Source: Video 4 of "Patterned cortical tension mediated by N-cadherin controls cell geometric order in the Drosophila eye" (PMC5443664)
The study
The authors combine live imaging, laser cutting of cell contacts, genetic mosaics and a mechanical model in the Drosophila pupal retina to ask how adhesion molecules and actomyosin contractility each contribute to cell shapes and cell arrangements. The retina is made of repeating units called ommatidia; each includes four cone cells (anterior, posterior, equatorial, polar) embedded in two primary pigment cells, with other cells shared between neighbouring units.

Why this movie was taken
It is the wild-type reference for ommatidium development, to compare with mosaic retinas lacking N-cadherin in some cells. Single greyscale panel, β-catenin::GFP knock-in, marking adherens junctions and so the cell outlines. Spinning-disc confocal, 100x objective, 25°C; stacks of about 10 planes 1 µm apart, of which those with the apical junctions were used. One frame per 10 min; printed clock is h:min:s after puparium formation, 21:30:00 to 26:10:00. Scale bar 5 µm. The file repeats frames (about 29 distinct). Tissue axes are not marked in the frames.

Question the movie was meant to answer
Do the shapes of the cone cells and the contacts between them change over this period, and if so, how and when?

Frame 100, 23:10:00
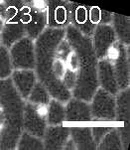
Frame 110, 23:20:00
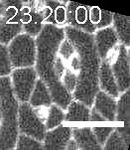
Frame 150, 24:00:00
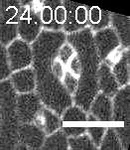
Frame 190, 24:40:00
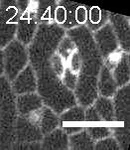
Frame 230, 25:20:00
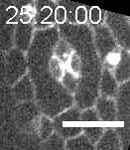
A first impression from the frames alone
Cone cells stay near a four-way vertex for about two hours, although the old contact was lost within about 20 minutes. Seen: the flanking cone cells share a 0.5-0.7 um contact until 22:40, have about 0.3 um at 22:50 and none resolvable at 23:00. No clear replacement edge appears for about two hours; a crosswise edge is hinted at from about 25:00 and is clearest only at 26:10. Interommatidial contacts in the same field close and reopen within 10-30 minutes. Established: a four-way stage is known for cone cells, so the stage itself is not new. Inference: loss and gain of contact may be controlled separately. Closure could follow strain or tension release, while opening may wait for cadherin supply, release of the flanking cells' hold on the vertex, or a drop in tension. A sub-resolution edge flickering between the two orientations would look the same.

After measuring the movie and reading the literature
Slow four-way stage in fly lens cells
In one developing fly eye unit, the old contact between two lens-forming cells shrinks within about 20 minutes and the four cells then cannot be told from a single meeting point for nearly two hours before a replacement contact is measurable; this slow stage was already described in a later paper.

First the limits: this rests on one ommatidium in one movie; no other movie opened shows a wild-type transition, and no cause was tested.

The four cone cells of a fly ommatidium swap neighbours in the pupa: two flanking cells lose their contact and the other pair gains one. The question was whether the swap pauses at a four-way vertex for two hours after a quick loss.

I recovered 29 time points and fitted each node with a clipped model of four arms joined by a flanking or crosswise edge. The flanking contact is 0.54-0.69 um in 8 of 8 frames through 22:40, then 0.33 um at 22:50 and 0.12 um at 23:00. The quick loss is real here.

For the pause I simulated 96 true four-way vertices, most with a bright blob like the saturated node. The fit then invents edges of up to about 0.35 um, more often crosswise. Against that null, 11 of 11 frames from 23:00 to 24:40 cannot be told from a four-way vertex. The first crosswise edge that beats it in fit quality is at 24:50, and 6 of 11 frames from 24:30 on do so; only 2 of 11 do so in length. So the reader's two hours is about right as the time without a resolvable edge, but the node may hold a short edge, changing orientation or passing slowly through zero. Saturation rises over the same period and limits what can be said. An apparent return of the old contact at 23:10-23:20, present in 15 of 15 fitting variants, also falls within the null.

One neighbouring pigment-cell vertex, measured the same way, goes from 0.21 to 0.64 um in ten minutes and later from 0.40 to 1.5 um in twenty, but keeps its orientation. It shows that the method sees fast opening; it is not a complete exchange, so the claimed contrast in dwell time is not established.

The source paper reports the transition; its Fig. 6A shows this ommatidium X-like at 23:00 and 25:00, without comment or timing. A later study describes the process directly: about ten hours of intercalation, a named four-way stage placed at 24% of pupal life, averaged lengths aligned to it, and counted reversions. Its Notch and endocytosis experiments already bear on how contacts are lost and kept. Stalled and reversing vertices are known in other epithelia.

What is left is a kinetic contrast, abrupt loss against slow gain, in one ommatidium. I did not find it stated in print, but could not view that study's averaged traces. The finding is ordinary and largely explained.

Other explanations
1) Short edge (<0.35 um) flickering between orientations: about 40%, compatible with the best explanation. For: the preferred sign goes flanking, mixed, crosswise and reversions are counted in print. Against: every such frame lies within the null. 2) Saturation, blur or plane choice lengthens the apparent dwell: about 35% for its exact length, about 5% for the whole effect. For: the blob null and rising saturation. Against: at 23:00 the X is clear with only 28 saturated pixels, and the same null cannot produce the 0.54-0.69 um old contact. 3) Steady slow growth from one orientation to the other through zero, with no true pause: about 30%. For: values drift from -0.3 to +0.3 between 23:20 and 24:50. Against: the old contact fell faster than the new one rose, but below the limit this is weak. 4) A brake on opening specific to these cells: about 15%, untested. Stalls of 15-40 min in germband and reversible notum exchanges show that stalling alone is not eye-specific.

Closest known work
PMC8180261 (opened; text and legends only, its figures could not be viewed): same four cells and stage, about 10 h intercalation, named four-way-vertex stage, averaged contact lengths aligned to it, reversion counts, Notch, adhesion and endocytosis requirements. Differs: Ecad::GFP, many ommatidia, perturbations. What may be left: the single-ommatidium contrast of fast closing and slow opening, not found in the text read. PMC5443664 (opened): source. PMC11500814 (opened): model of stalled fourfold vertices, cites 15-40 min in germband. PMC5703647 (opened): reversible notum exchanges, and four-way vertices that reform the lost junction. PMC8211246 (opened): imposed T1 delays. PMC6894751 (not opened): Sidekick at vertices in embryo intercalation.

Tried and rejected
My first draft proposed a partial return of the old contact at 23:10-23:20 and opening from 24:30. The null test rejected both as unproven. The first draft also said that the sign flips with settings throughout 23:30-24:20; in fact 23:40-24:00 is crosswise in 15 of 15 variants, though within the null. A fit with core brightness up to 500 hid short edges and was replaced. The interommatidial vertex was rejected as a clean fast exchange. Video 5 was rejected as a repeat because of genotype and start time.

